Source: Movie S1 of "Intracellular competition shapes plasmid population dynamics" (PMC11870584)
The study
The authors join two plasmid variants into one synthetic dimer in E. coli, then split it with a recombinase (FLP), so that every cell starts with equal amounts of both. They then follow how the two variants fare within cells and across the population.

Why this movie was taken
It is the basic solid-medium experiment with two nearly identical ColE1-like plasmids, pScar (mScarlet-I, red fluorescent protein) and pWater (mWatermelon, green fluorescent protein), in DH5α cells. A razor blade laid down a 3.8 cm line of dimer-carrying cells on arabinose agar. After 12 h at 37°C, the shift to 30°C activated FLP; the movie starts immediately after dimer splitting. Left: fluorescence time-lapse of the growing population. Colour appears to follow the histogram's scale: red, mostly pScar; blue, mostly pWater; yellow, similar amounts of both (colour key inferred, not stated). Right: histogram of relative fluorescence along the colony boundary (0 to 1), with a printed clock, 0 to 13 days since induction. The frame interval is not stated; there is no scale bar. The vertical axis of the histogram rescales.

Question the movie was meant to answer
How does the plasmid composition of cells at the colony boundary behave over time and space after the dimers are split?

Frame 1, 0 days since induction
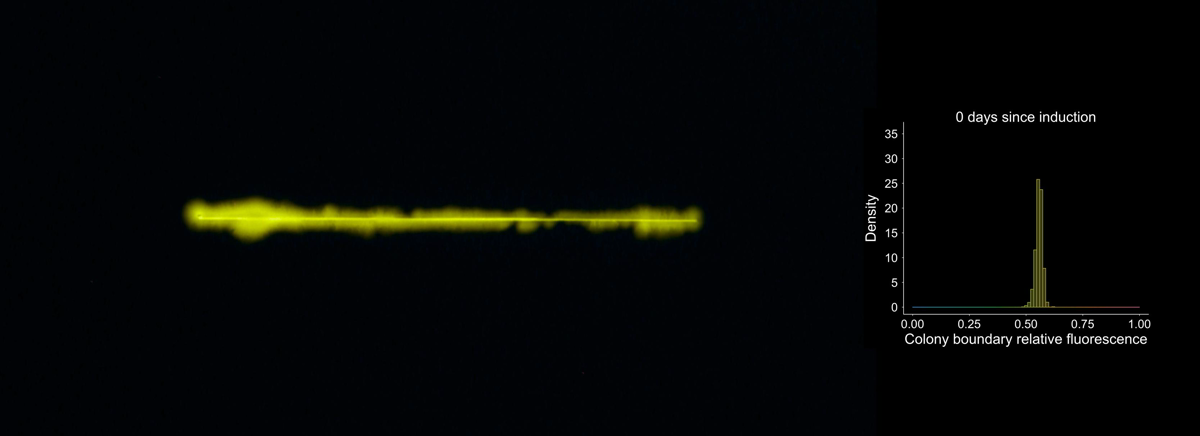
Each E. coli cell here carries a small population of plasmids. ColE1-type plasmids are known to limit their own copy number through a diffusible antisense RNA that blocks the replication primer. Because pScar and pWater are nearly identical, that control should count them together: it holds the total steady but not the ratio. Replication picks copies more or less at random and division shares them out without an active segregation system, so a mixed cell's ratio can drift until one variant is lost, which is irreversible without new plasmid input. In the dimer the two are physically joined and inherited one-to-one. FLP has now cut that link, and the experiment asks how fast cells at the colony edge, whose descendants found the new growth, become pure, and whether either variant is favoured.

At this moment the cells are still evenly mixed. Both reporters are balanced along the whole inoculated line, with no sectors, and the boundary histogram is one narrow peak near 0.56. The small offset from 0.5 probably reflects reporter brightness or calibration rather than extra pScar. The uneven width of the band suggests patchy seeding or growth during the 12 h before splitting. Inherited fluorescent protein will probably make colour lag behind plasmid content.

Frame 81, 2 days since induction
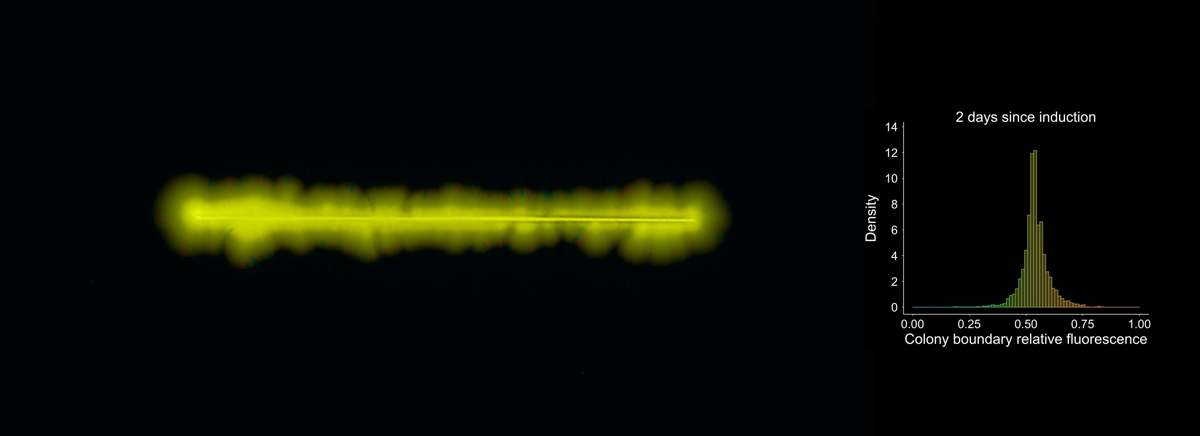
The growing edge has begun to lose its uniform plasmid mixture. For most of the first day or so the colony spreads outward while the boundary histogram stays a single narrow peak. It then broadens quickly, and by day 2 peak density has fallen from about 26 to 12, with tails from roughly 0.3 to 0.8. Tiny patches rich in pScar or pWater dot the rim, so neighbouring lineages now differ.

The delay probably combines the generations drift needs, dilution of inherited fluorescent protein, and averaging over many cells at each point of the edge. Patches become visible once a few front cells found local clones. The older interior stays mixed, probably because its crowded cells have largely stopped dividing.

Both tails grow, so neither variant is clearly favoured, and almost no edge is yet pure. Earlier, the whole peak slid from 0.56 to about 0.51, then partly back, without widening. That coherent shift suggests reporter physiology after cooling rather than drift, which would spread lineages apart.

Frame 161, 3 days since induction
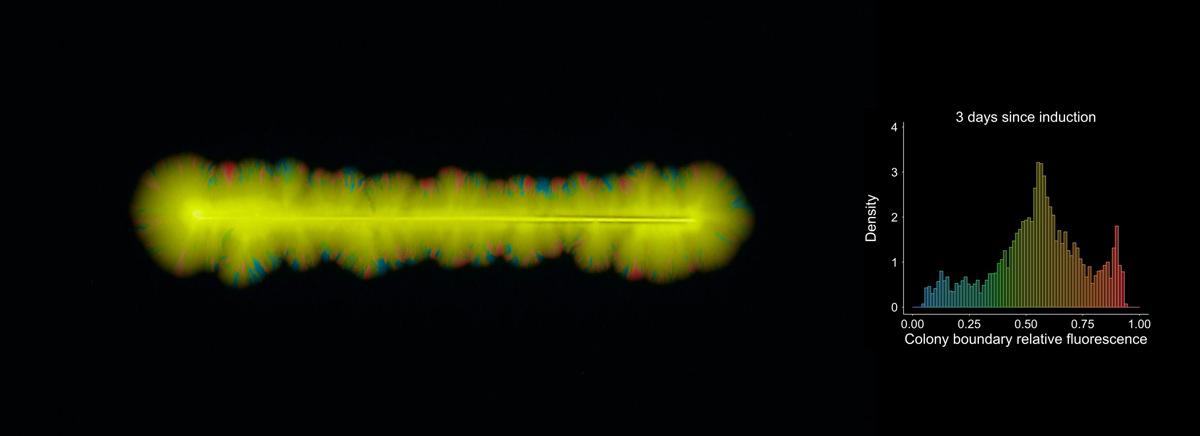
Lineages at the colony edge are now reaching near-pure plasmid states. Peak density falls from about 12 to 3, while a distinct pScar mode builds near 0.9 and a broader pWater shoulder near 0.1. The central peak stays near 0.55 and shrinks rather than moving. The two extremes hold roughly similar shares, so the sharper pScar peak alone is not evidence of advantage. Pile-up at the extremes fits loss of one variant as an irreversible endpoint; residual protein, background or blurring probably keeps readings from reaching 0 and 1.

Two levels of chance are probably at work: drift inside cells makes pure founders, and their descendants then take over bits of the front. Near the rim, pScar and pWater patches lengthen outward into wedges, while their inner tips stay put, recording where each lineage first became distinct. The rounded ends remain mostly mixed, with only thin streaks, perhaps because their expanding arc retains more lineages side by side.

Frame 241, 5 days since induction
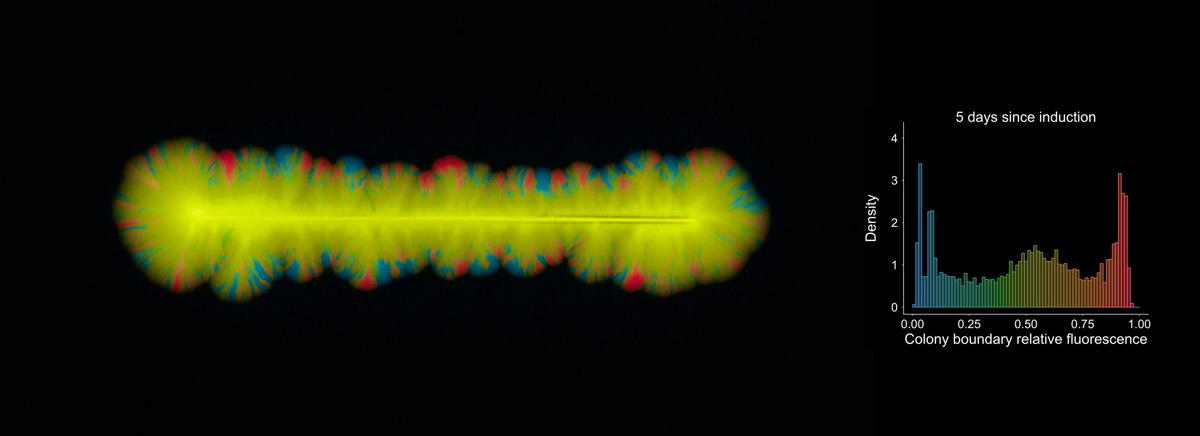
Fixation of one plasmid variant is now common along the growing edge. The mixed mode falls from about 3.2 to 1.4 but stays near 0.55, while both near-pure modes grow to above 3. Neither variant is winning: readings below 0.2 and above 0.8 each make up about a quarter of the edge, and pScar and pWater sectors are interspersed.

The pWater side also changes form, from a broad mode near 0.12 to two peaks near 0.03 and 0.08. Most of this happens within about five hours, midway between days 4 and 5, when mScarlet-I brightness also drops by about 5% in the mixed interior. A step shared by growing rim and crowded interior points to a change in red imaging, so gradual dilution of inherited mScarlet-I is not needed to explain it. Real purification is clearer in space: one pScar sector in the left lobe is pale at its base and purer toward the rim, so a biased lineage became purer as it advanced.

Existing sectors lengthen with the front, and some flare where it bulges. The rounded ends, almost wholly mixed at day 3, now carry many narrow sectors of both types, although roughly four-fifths of their rim is still mixed against about half along the sides. Purification there was delayed rather than prevented. Behind the rim, patches keep their place, consistent with cells that have largely stopped dividing.

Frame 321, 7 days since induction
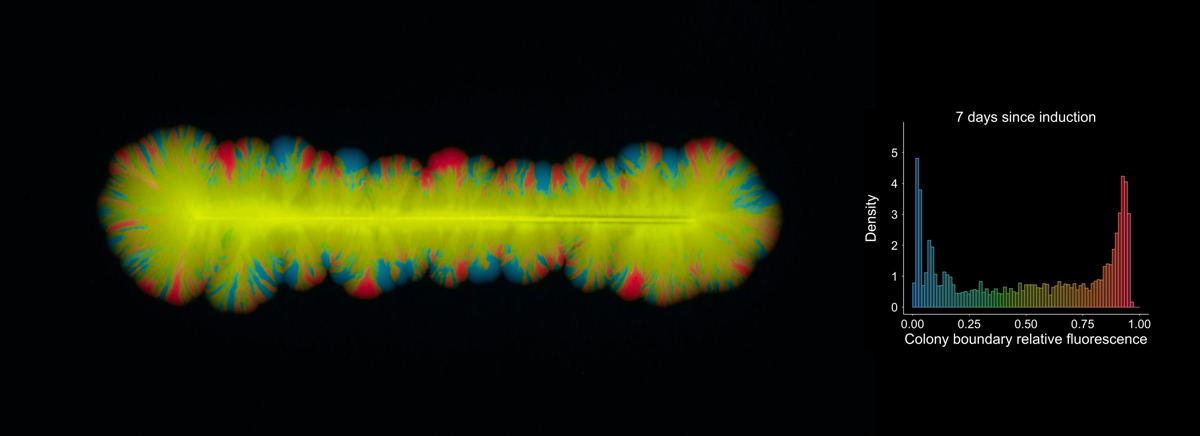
Plasmid drift has now erased the starting mixture as a preferred state at the colony edge. The central mode near 0.55 sinks over the first day or so and is gone by day 7, replaced by a low, nearly flat plateau, while both near-pure modes rise above 4. By eye, readings between 0.2 and 0.8 fall from about half the edge to just over a third. In neutral drift theory, unfixed ratios flatten in this way and then drain to both extremes, so the shape fits drift without selection, although blurring across sector borders also adds intermediate readings.

Both modes sit slightly closer to 0 and 1, probably as growth dilutes the lost variant's reporter. In the left lobe, pale pScar-biased lineages give rise to purer pScar at the rim, and pWater streaks lengthen and widen beside them, so the rounded ends are catching up. Sector bases stay put, and neither variant consistently displaces the other.

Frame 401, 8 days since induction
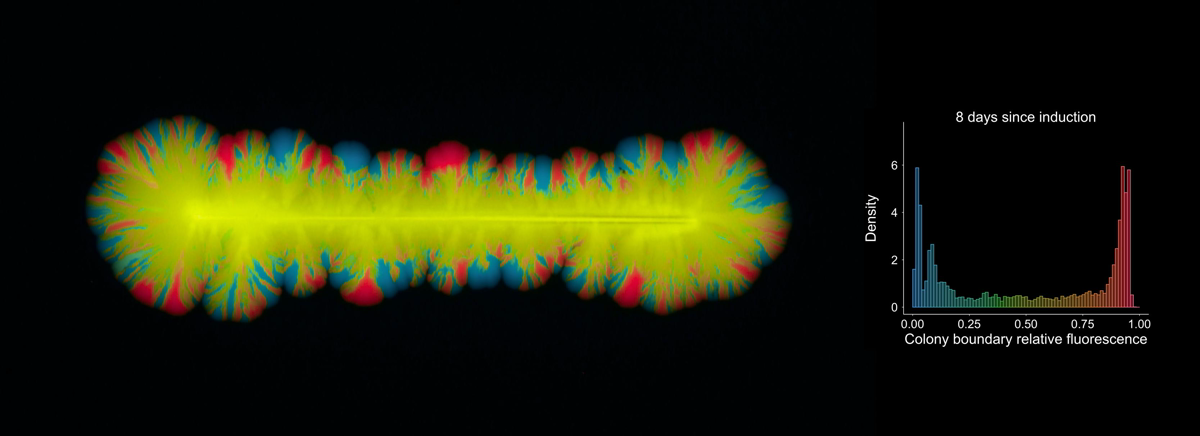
The boundary population is now draining from mixed states into the two pure ones. The middle of the histogram stays nearly flat but sinks from about 0.6-0.7 to 0.4, so readings between 0.2 and 0.8 fall from over a third to just under a quarter of the edge. Both near-pure modes reach about 6. Neutral theory predicts this once the ratio distribution has flattened: each remaining mixed lineage has a steady chance per generation of losing one variant or the other. Mixed lineages can also be cut off when pure neighbours widen at the front. In the left lobe, pScar and pWater sectors lengthen and some broaden, narrowing the mixed rim between them.

The pWater side keeps two peaks, near 0.02 and 0.08, with a weaker bump near 0.14. Dilution of mScarlet-I should slide the outer peaks toward the first, but their spacing is nearly even and does not change. Regular steps like these probably come from coarse measurement of a very dim red signal rather than from distinct plasmid states, though a stable low level of pScar cannot be excluded.

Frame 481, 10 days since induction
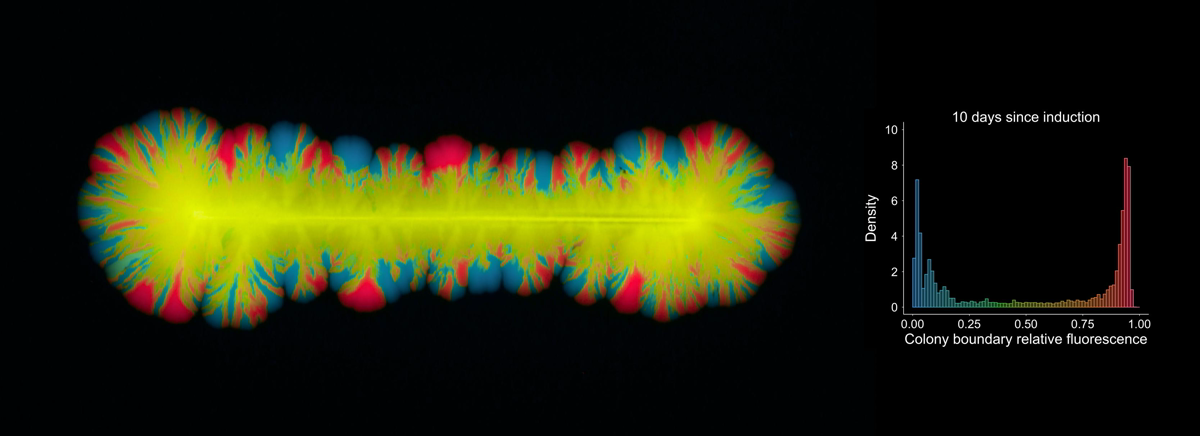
The colony edge is now mostly made of lineages that have effectively settled on one plasmid. The histogram's middle sinks from about 0.4 to 0.25 while staying nearly flat, so readings between 0.2 and 0.8 fall from just under a quarter to about 15% of the edge. The modes rise to about 7 for pWater and 8 for pScar. The near-pure shares, equal at day 5, now lean toward pScar, about 47% against 39%. With some 50 sectors of each type, a gap this small is within what chance among lineages could give, so it is not evidence of selection.

Neutral theory predicts that a constant fraction of mixed lineages fixes per generation, and the mixed share has indeed shrunk by a near-constant fraction, about a fifth per day, since day 3. Part of the residual middle is probably blur across sector borders, but a few mixed wedges still reach the left lobe's rim, and one of them gives rise to a new pScar clone.

Becoming pure does not secure a lineage's future. Close to that clone, a pScar streak, already enclosed by day 8, stays fixed while the rim advances beyond it and pWater neighbours lengthen. Its cells were probably cut off from the front. On the right lobe's shoulder, a wedge dim in both reporters opens between two pScar sectors, probably a clone that lost plasmids or their expression.

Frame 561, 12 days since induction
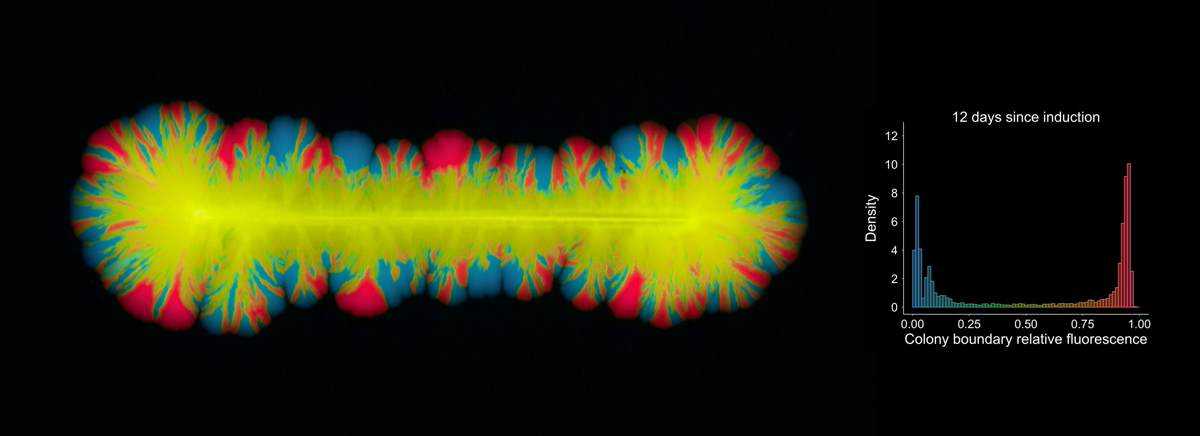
The colony edge is approaching a patchwork of pure lineages, and change is slowing because few mixed cells remain for drift to act on. Readings between 0.2 and 0.8 fall from about 15% to 11% of the edge. The pScar mode climbs from about 8 to 10, whereas the small pWater gain is within its fluctuation. Near-pure pScar now covers about half the edge and pWater about 39%, so nearly all of this interval's gain went to pScar. With both types still common, one colony cannot separate that from chance.

The front still creeps outward, at about 0.3 mm a day at the rounded ends and 0.2 along the sides, roughly a quarter of its initial speed. Slower growth means fewer generations per day, which should also slow purification. The ends probably reach fresher agar. There, existing pScar and pWater sectors mostly just lengthen, and the dim wedge on the right lobe keeps pace with its pScar neighbours and widens. Thin mixed-looking seams persist where sectors meet, so part of the remaining middle is probably blur or neighbouring cells overlapping, not cells carrying both plasmids.

The second pWater peak stays near 0.08 despite continued growth, further weakening mScarlet-I dilution as its explanation.

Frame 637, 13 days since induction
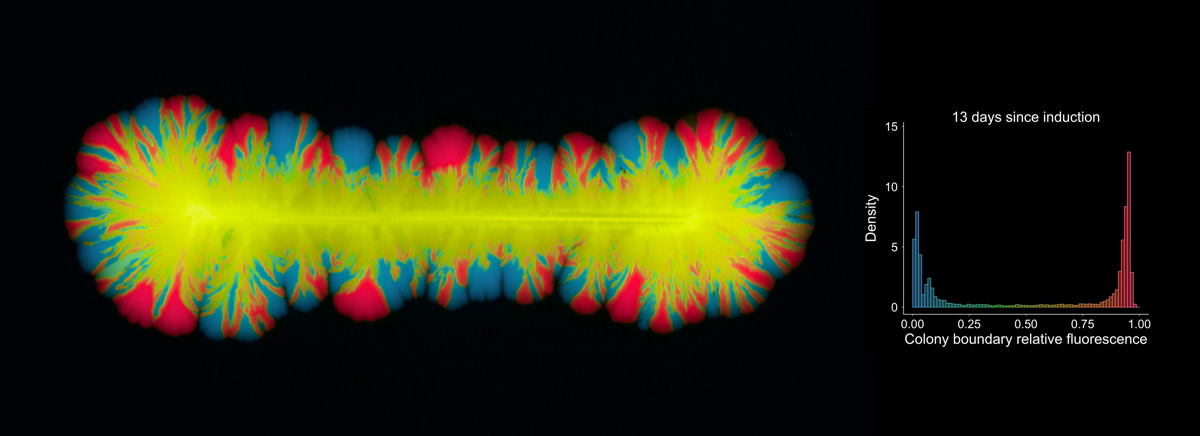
Most lineages at the growing edge have settled on one plasmid, and the last visible change is a tidying-up at both extremes. The pScar mode climbs from about 10 to 13 and readings above 0.9 grow from about 44% to 48% of the edge. The pWater share stays just under 40%, but within it readings below 0.05 grow from about 23% to 26% as less pure ones thin. Mixed readings fall from 11% to 8%, so the pScar gain comes mostly from mixed or pScar-biased edge rather than from displacing pWater. Those lineages are probably losing their last minority copies, or diluting the inherited reporter. The final balance, about 54% pScar to 38% pWater, is still within chance for some 40-45 sectors of each type.

The front still creeps outward. In the right lobe, established pWater and pScar sectors lengthen side by side while their bases and the mixed interior stay put. The dim wedge there also lengthens at about a third of the surrounding brightness, so its cells keep growing. Its faint, balanced signal should count as mixed in the histogram, although it covers only about 1% of the edge.

The colony thus preserves its history: mixed ancestors inside, mostly pure descendants at the rim. Both variants survive in the population although few edge lineages still appear to carry both, as expected from nearly neutral drift.

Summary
In each E. coli cell, pScar and pWater probably share one copy-number control, which holds their total but not their ratio; plasmids with the same ColE1-type origin are known to displace each other over generations (PMC9458437). Random replication and partitioning let the ratio drift until one variant is lost, and growth at the colony edge spreads the result. At day 0, just after FLP split the dimers, the edge was evenly mixed, with one peak near 0.56. After a lag of about a day, the peak broadened. Near-pure modes appeared by day 3 while the mixed peak shrank in place. By day 7 that peak was gone, leaving a flat plateau between two extremes. The mixed share shrank by about a fifth per day, from just over a third of the edge at day 7 to 8% at day 13. Pure founders produced sectors that lengthened outward, some widening and others being cut off, while the front slowed about fourfold. The interior kept its mixed signal, probably because its cells had largely stopped dividing, so the colony records its own history from centre to rim.

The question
Over time, boundary lineages go from uniformly mixed to mostly one plasmid, through a unimodal (day 0), three-peaked (day 3), flat-middled (day 7) and finally two-peaked distribution (days 10-13). In space, purity begins as tiny patches at the rim that become interspersed pScar and pWater sectors, sooner along the sides than at the rounded ends. The movie answers this clearly at the colony scale. It answers only partly why. Shares were equal at day 5 and ended near 54% pScar to 38% pWater, a gap that chance among some 40-45 sectors of each type could give, so the result fits nearly neutral drift without excluding weak selection. In the authors' trimethoprim competition (Movie S5), by contrast, near-pure pWater reaches about half the edge against a fifth for pScar. Pixels average many cells, and fluorescence lags plasmid content. In their single-cell Movie S3, about 15% of cells are already fixed at 13 hours, when this colony's edge is still one narrow peak, so much of the colony's lag may be growth conditions and averaging. Fine structure on the pWater side (a step between days 4 and 5, then evenly spaced peaks near 0.02, 0.08 and 0.14) probably comes from imaging.

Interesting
1. The rounded ends purified later than the sides (at day 5, about 80% mixed against 50%) although they advanced further, 8-9 mm against 5 mm in all. Slow growth is therefore an unlikely cause. Their expanding arcs may keep more lineages side by side, or copy number may differ. The delay is clear, the cause uncertain. Test: compare circular and linear inocula, measuring edge growth and copy number.

2. From about day 8-9 a wedge dim in both reporters opened between pScar sectors on the right lobe and kept pace with the front. It may be a clone that lost its plasmids, their expression, or most of its copy number. The wedge is clear, its nature is not. Test: pick those cells, test for plasmid and sequence it.

3. Before broadening, the whole peak slid from 0.56 to about 0.51 within the first day and then recovered, while the old centre barely changed. Movie S5 shows the same slide, so it is not peculiar to this colony. Cooling may have changed reporter maturation or expression in newly grown cells, since drift would not move all lineages together; dim-edge background is an alternative. Confidence is moderate. Test: cool cells with unsplit dimers, and pure-plasmid controls, without FLP.

